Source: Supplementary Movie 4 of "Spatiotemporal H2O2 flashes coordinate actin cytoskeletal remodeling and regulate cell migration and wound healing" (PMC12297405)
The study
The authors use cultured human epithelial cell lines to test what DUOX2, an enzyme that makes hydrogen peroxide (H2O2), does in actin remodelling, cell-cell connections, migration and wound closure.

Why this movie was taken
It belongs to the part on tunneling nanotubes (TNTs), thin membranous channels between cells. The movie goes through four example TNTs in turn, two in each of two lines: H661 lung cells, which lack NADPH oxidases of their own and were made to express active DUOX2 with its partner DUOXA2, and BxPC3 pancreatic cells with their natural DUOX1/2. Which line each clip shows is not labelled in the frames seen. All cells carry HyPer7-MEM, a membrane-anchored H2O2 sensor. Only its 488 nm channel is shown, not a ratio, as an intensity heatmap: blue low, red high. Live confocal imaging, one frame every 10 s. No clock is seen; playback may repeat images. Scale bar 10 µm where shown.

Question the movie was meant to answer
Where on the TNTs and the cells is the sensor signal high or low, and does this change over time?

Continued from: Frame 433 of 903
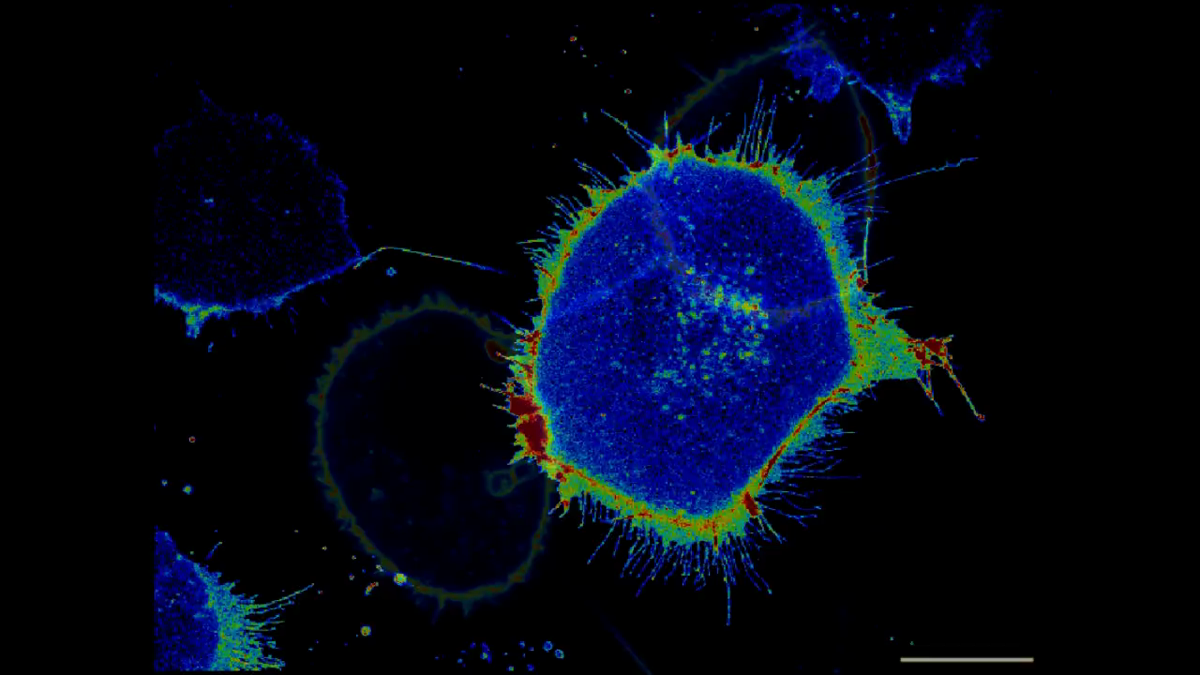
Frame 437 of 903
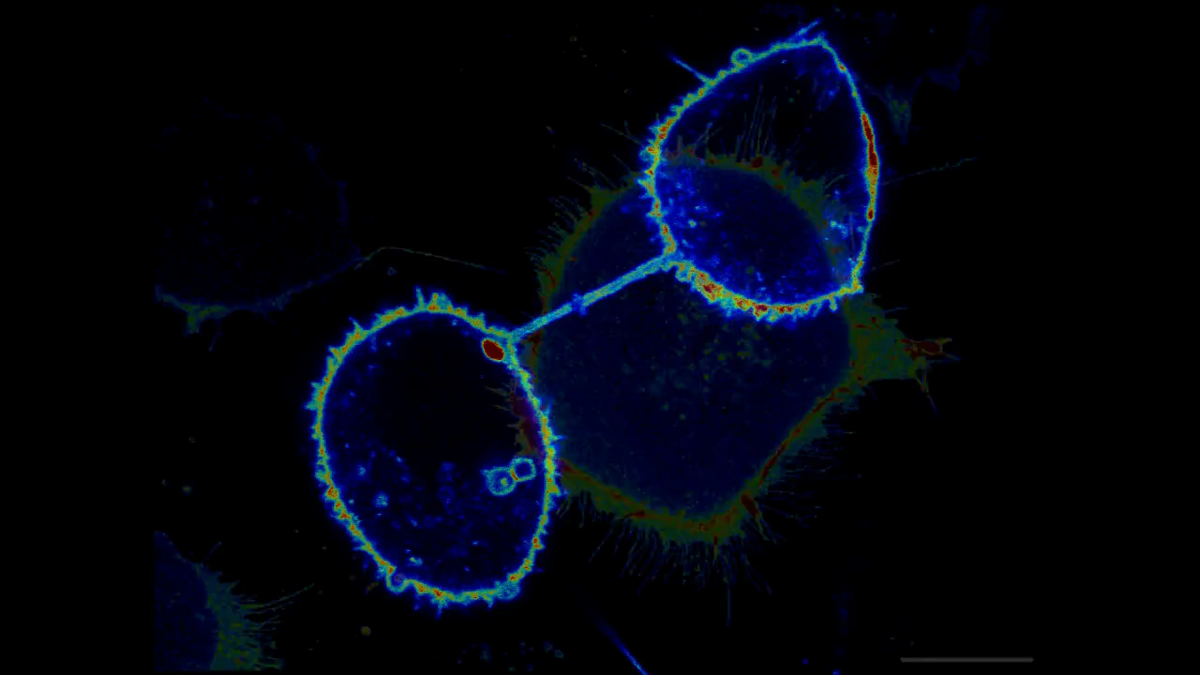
A new pair, probably BxPC3 given the clip order, is joined by a TNT candidate: a straight, fairly thick bridge between two rounded cells, drawing the upper cell's membrane to a point as tension would. Its edges look brighter than its middle, suggesting a membrane tube or two parallel strands, and a small bulge midway could be cargo or extra membrane.

Thin rims and dark interiors suggest a plane through the cell bodies, so this bridge probably spans above the substrate, as TNTs often do. HyPer7-MEM is moderate along it and higher in patches of the spiny rims. The hottest spot is an oval body inside the lower cell beside the bridge's base, perhaps a vesicle with dense or oxidised sensor. The brightening is the cross-fade, not an H2O2 rise.

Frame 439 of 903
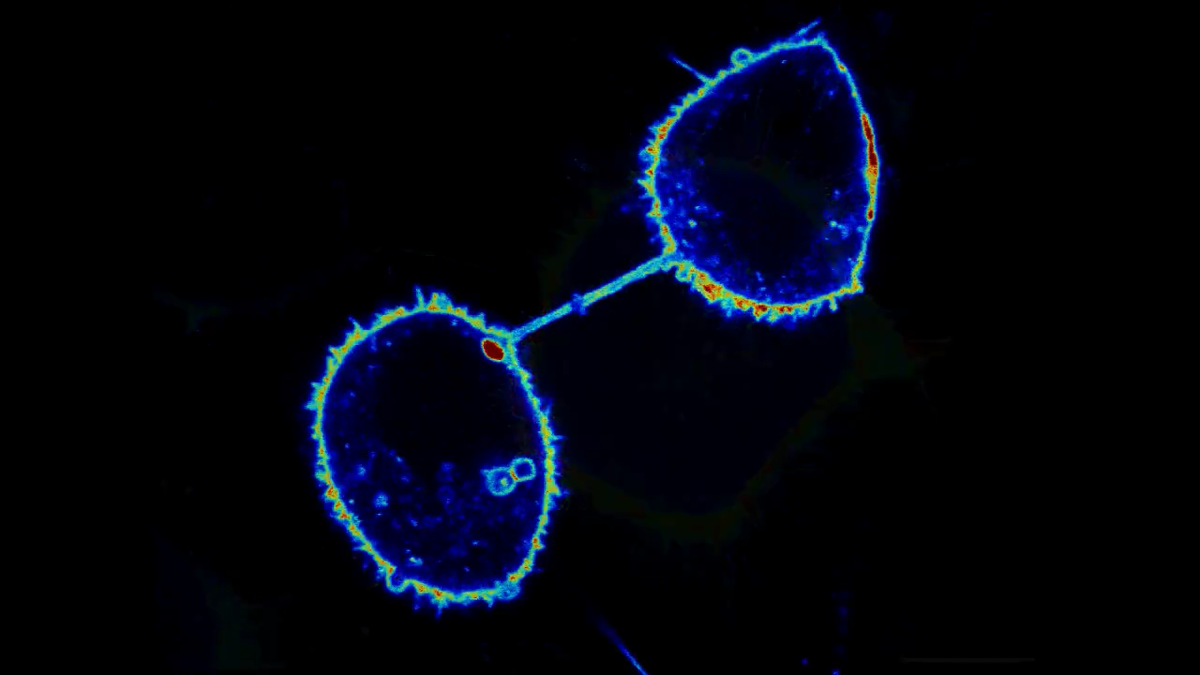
The two cells and their bridge show no measurable movement here; the previous clip has nearly faded out, so the slight brightening is no H2O2 rise. With the overlay almost gone, the bridge clearly crosses a gap with no other visible cell, and both its ends meet the cell rims.

The bulge near the bridge's midpoint carries less HyPer7-MEM signal than the shaft, which weakens the idea of densely packed extra membrane. It could be passing cargo, a join between two protrusions, or a midbody: two similar-sized daughter cells finishing division would also share a straight bridge with a central swelling. Movement of the bulge along the bridge would favour cargo.

Inside the lower cell, two ring-shaped vesicles press together and give their highest signal where they touch. Two apposed membranes probably explain this better than local oxidation. The large dark areas are probably nuclei, with the smaller vesicles gathered to one side.

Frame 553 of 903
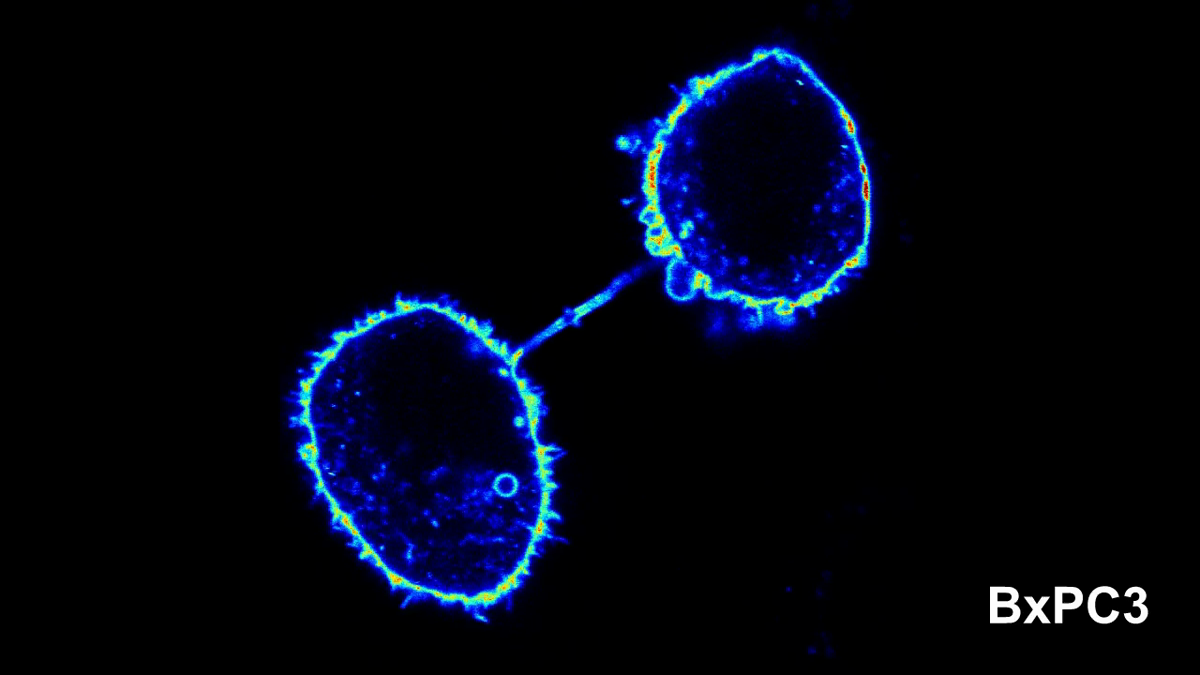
The label confirms BxPC3 cells, so any DUOX-derived H2O2 here comes from their natural DUOX1/2. The bridge outlasts clear remodelling at both ends. Its collar-like bulge shifts only slightly, from about 45% to 40% of the way from the lower to the upper cell, which argues against passing cargo and favours a fixed structure, such as a midbody or a join between two protrusions, so calling this a TNT remains provisional. Around mid-interval small swellings do move along the bridge, but only between the collar and the upper cell, and toward that cell. Moving bulges are also described on TNT-like protrusions in embryos [PMC6997949] and suggest transport of membrane, fluid or cargo.

HyPer7-MEM is moderate, and somewhat higher on the collar's upper-cell side. Late on, the lower end dims and recovers, then the upper end dims and the shaft bends slightly. This alternation fits tilting out of the plane better than local reduction of H2O2.

The lower cell's hottest body meets the rim at the bridge base, shrinks and is gone by mid-interval; it may have fused with the membrane or left the plane. One of the paired vesicles disappears too.

The upper cell rounds up and late on pushes out smooth blebs, one beside the bridge base, probably where cortical contraction drives membrane off the actin cortex. Their thin walls carry less signal than the folded rim.

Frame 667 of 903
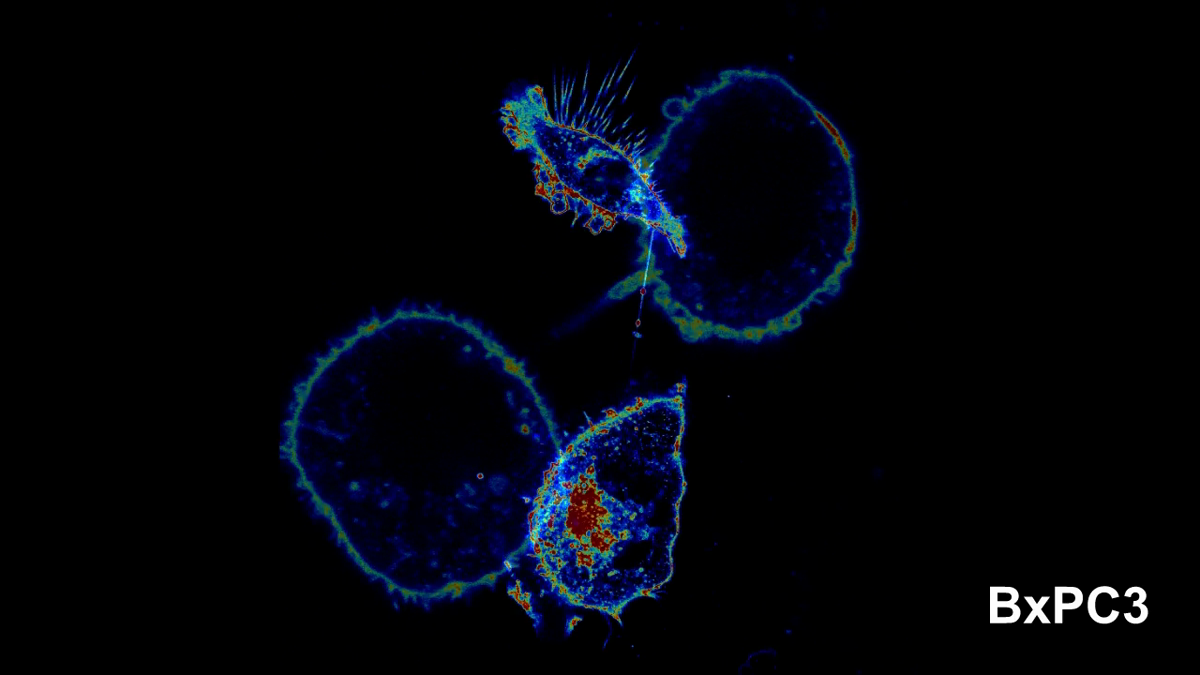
The bridge stays in place but tilts through the focal plane. Its upper end regains HyPer7-MEM signal early, showing two edges, while its lower end fades steadily until the part below the collar is nearly lost. That recovery favours the earlier tilting explanation over breakage or reduced H2O2. The collar keeps roughly its distance from the upper cell, while the segment toward the lower cell shortens by over a third, as tilt or the lower cell's rounding would produce; a midbody or fixed join still fits.

Between collar and upper cell, the tube's edges part into spindle-shaped swellings that repeatedly travel to the upper cell, each crossing much of this segment in a few images, and the base there flares. Membrane, fluid or cargo is therefore probably moving into the upper cell. No swelling is seen to cross the collar, and none stands out from the tube wall as a lasting hot spot.

The upper cell's blebs turn over quickly, probably as the cortex detaches and re-forms. A saturated body just off its blebbing rim persists through much of the interval and then shrinks away, perhaps a vesicle or pinched bleb. On the far flank, smooth-looking rim holds lasting, lengthening high-signal patches, so local oxidation is a better candidate here, though pressed folds remain possible. The lower cell rounds up; its ring vesicle vanishes as a high-signal body grows near the rim and begins to split.

The next pair is cross-fading in: a ruffled, spiky cell sends a thin thread with saturated beads toward a cell with intense internal membranes, but the thread's far contact is unresolved.

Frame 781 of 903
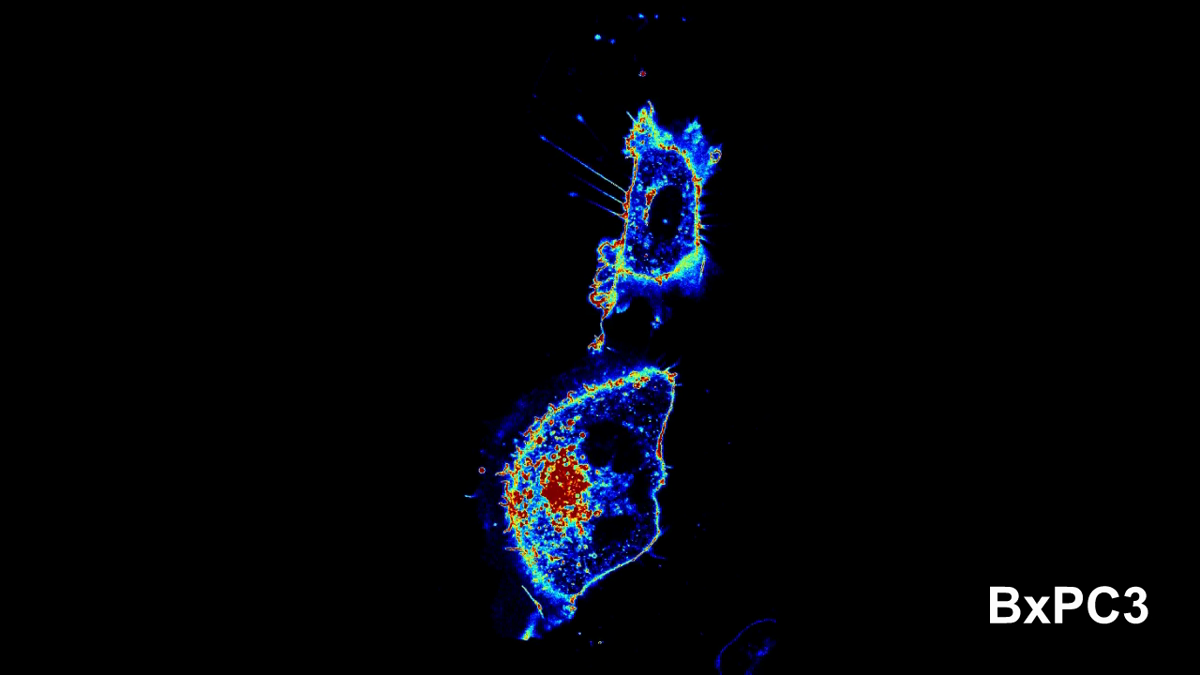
The small BxPC3 cell migrates over its own thread, which makes only a weak, intermittent link to the larger cell. The beaded thread first fades, leaving spots in the gap, then returns: for a short time HyPer7-MEM is saturated at a bead near its far end and along stretches of the shaft, and a fainter strand continues past the bead to the thin lamella the larger cell spreads ahead of its rim. Whether the two membranes are continuous there cannot be told. The bead hardly moves while the cell body swells toward it in smooth lobes and spreads a thin lamella over its path, so this bead is probably held on the substrate and is not cargo travelling along the thread. Its high signal is lost once the lamella arrives. Late on, the cell sends out a new process from its lower flank; its HyPer7-MEM-rich tip nears the larger cell without clear contact.

On the trailing side, straight fibres lengthen and thin out as the body moves away, so they are probably retraction fibres. The lamella then withdraws as the cell narrows.

The larger cell's upper-flank ruffles rise and subside, while its internal cluster stays saturated, probably Golgi or recycling membrane packed with sensor. Thin lamellae remain low and folds high, as membrane amount would predict, without excluding local H2O2.

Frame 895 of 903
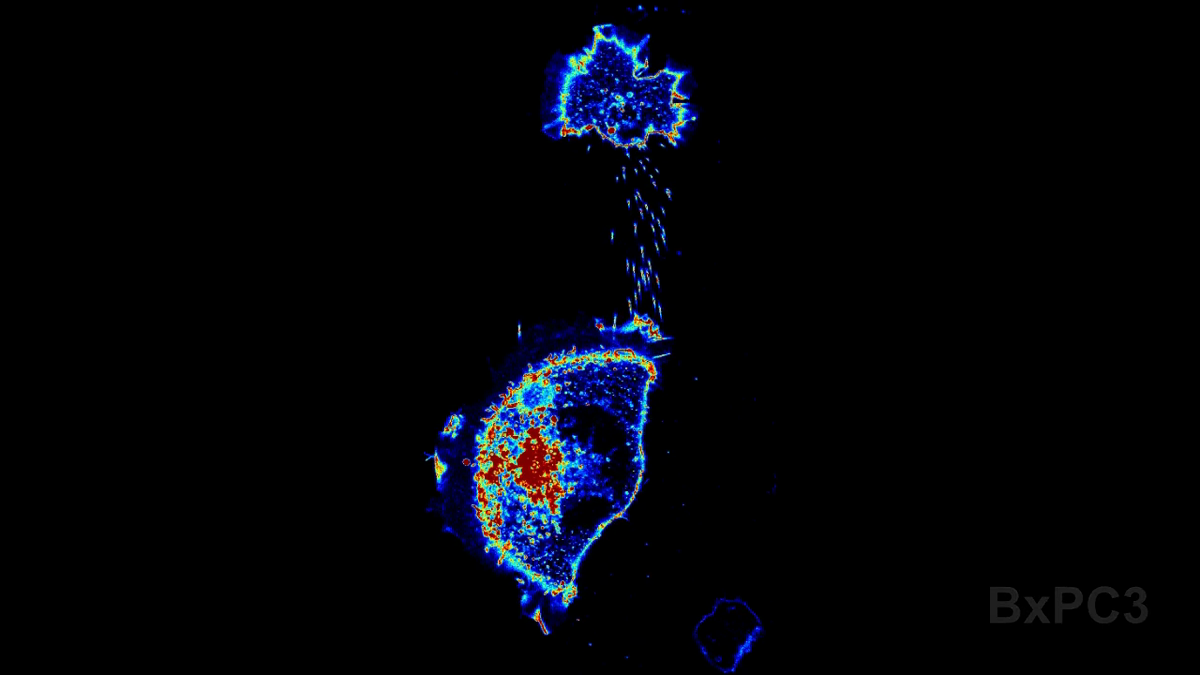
The small BxPC3 cell reaches its neighbour, then pulls away. Early on, a thin thread spans the gap to the larger cell's bright rim for a number of images, running from the place where the earlier thread left its spot. It carries moderate HyPer7-MEM signal with brief brighter patches and no lasting hot spot. The cell then widens and elongates along this route until its tip lies against, or very near, the larger cell, so the thread may have acted as a guiding filopodium rather than a durable TNT.

Later the whole tail retracts quickly, with the nucleus near the rear, and the cell spreads a new ruffled front away from its neighbour. Contact inhibition of locomotion could explain the reversal. Short streaks aligned with its path remain, probably membrane and retraction-fibre pieces held at old adhesion sites; they do not make a continuous bridge.

The larger cell's internal cluster stays saturated while a rounder, moderate-signal patch develops beside it, perhaps gathering vesicles.

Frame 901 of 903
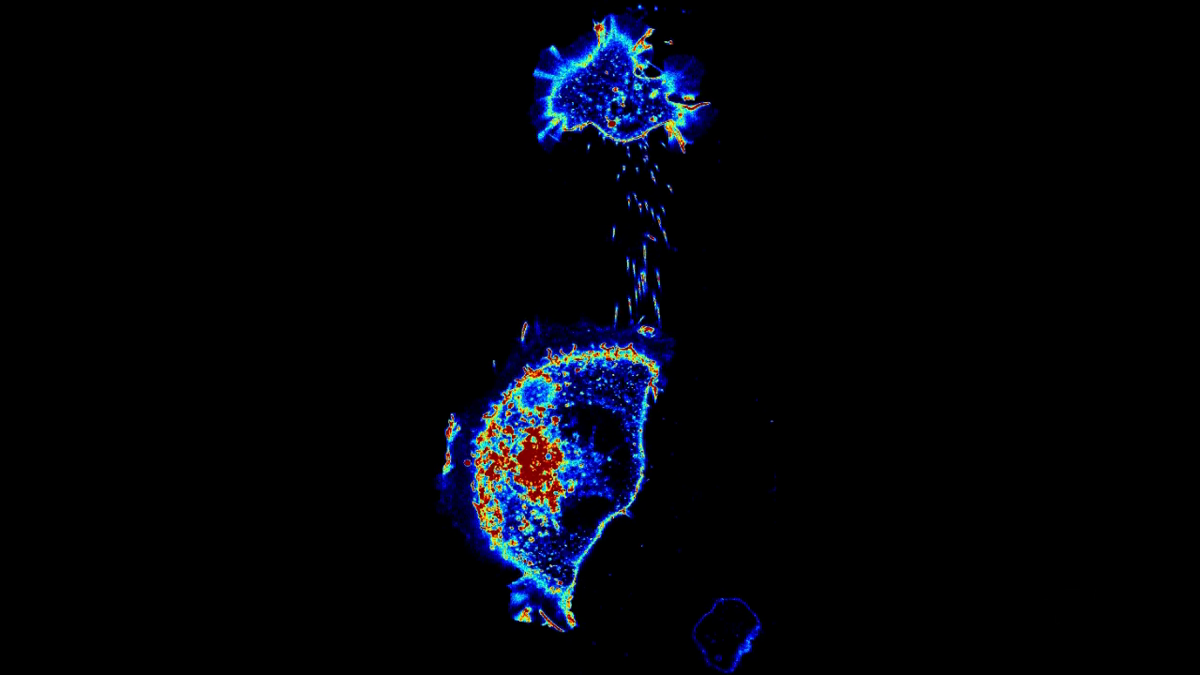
The small BxPC3 cell re-spreads after its retraction: thin, low-signal lamellae widen around its front and both flanks, stiffened by spikes that are probably actin bundles, while the edge facing its neighbour draws into smooth, concave arcs. This front-rear split fits the proposed contact-induced reversal, with protrusion on the free sides and contractile tension behind. As the left rim opens out, its HyPer7-MEM hot patches spread into a moderate band, again favouring unfolding membrane over loss of H2O2; high signal moves to the growing spikes on the opposite flank.

The streaks between the cells stay in place without merging or shortening appreciably, so they behave as substrate-held remnants, and no bridge re-forms.

The larger cell's ruffle at the base of this trail curls into a ring, then shrinks to a small high-signal spot, while its lower tip spreads a spiked lamella. Its internal cluster stays saturated and the rounder patch persists, so this pair's lasting high signal is inside the cell rather than on a connecting TNT.

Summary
DUOX enzymes normally release H2O2 outside the cell; it can re-enter and oxidise cysteines on actin regulators. HyPer7-MEM reports oxidation at membranes, but its single-channel signal also rises with sensor amount and folding. Frame numbers serve as times, since images repeat; the first BxPC3 clip, for example, holds only about 45 distinct images, about 7 min at 10 s each.

In the first H661 clip (frames 1–105), a high-signal ruffle thinned into fibres and faded, while a swelling moved down a long process toward the cell body. In the second (about 123–433), a bridge outlasted constant rim ruffling. Its high-signal flare became a bead and slid into the large cell by about frame 340, while one of two strands was lost (about 316). The thinner strand's near end dropped from view (about 353–371), returned by 377 and faded again after about 411, probably by tilting out of focus.

In the first BxPC3 clip (437–667), a bridge with a central collar persisted, tilting through focus, while swellings travelled from the collar side to the upper cell, which blebbed. In the second (about 667–901), a small cell's beaded thread weakly reached its neighbour's lamella and later its rim; the cell followed, retracted and re-spread, leaving membrane streaks.

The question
HyPer7-MEM was high in ruffles, folded rims and spikes, low in thin lamellae, and saturated in one BxPC3 cell's internal cluster (frame 901). On thin processes the peaks often lay in swellings and beads: about two to three times the shaft on the H661 process (105), the bead of the second H661 bridge (277), and a saturated bead near the end of a BxPC3 thread (689–723). Shafts had no fixed level: the second H661 bridge was high at frame 127 but moderate by 391, and the first BxPC3 bridge stayed moderate, dimming at either end by turns. Signal changed over time with membrane shape, bead movement and focus.

The movie therefore partly answers the question. It maps the signal and its changes, but without a ratio or a DUOX-inactive control it cannot establish local H2O2. In the study's two-channel movie of an H661 cell, 488 nm hot spots and ratio hot spots largely coincide, ruffles included, so oxidation may well contribute; that movie does not test TNTs. Some bridges here are also not proven TNTs.

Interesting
1. The H661 bridge's bead moved into the large cell while two strands became one (frames 163–391). This could be unzipping of paired strands or membrane transport. The movement and the loss of one strand are clear; the mechanism is uncertain. Fast z-stacks with actin and membrane labels, plus photoactivated membrane in one cell, would separate these and show whether the strand's fading end left the plane.

2. The first BxPC3 bridge kept a central collar while swellings moved along only one side of it, toward the upper cell (about 493–507 and 583–637). The collar may be a midbody between daughter cells rather than part of a TNT, or a join between two protrusions. I am fairly sure of the swellings' direction, unsure of the collar's identity and of whether it blocks passage. Following the pair back to division, staining for tubulin, MKLP1 and CEP55, and photoactivating a soluble dye on one side would test this.

3. The small BxPC3 cell neared its neighbour, withdrew and left aligned streaks (781–901). Contact inhibition of locomotion with adhesion-held remnants is plausible from this single encounter. Many collisions, scored against free cells and with DUOX inhibited, would test it; paxillin and integrin labels would show whether the streaks mark old adhesions.

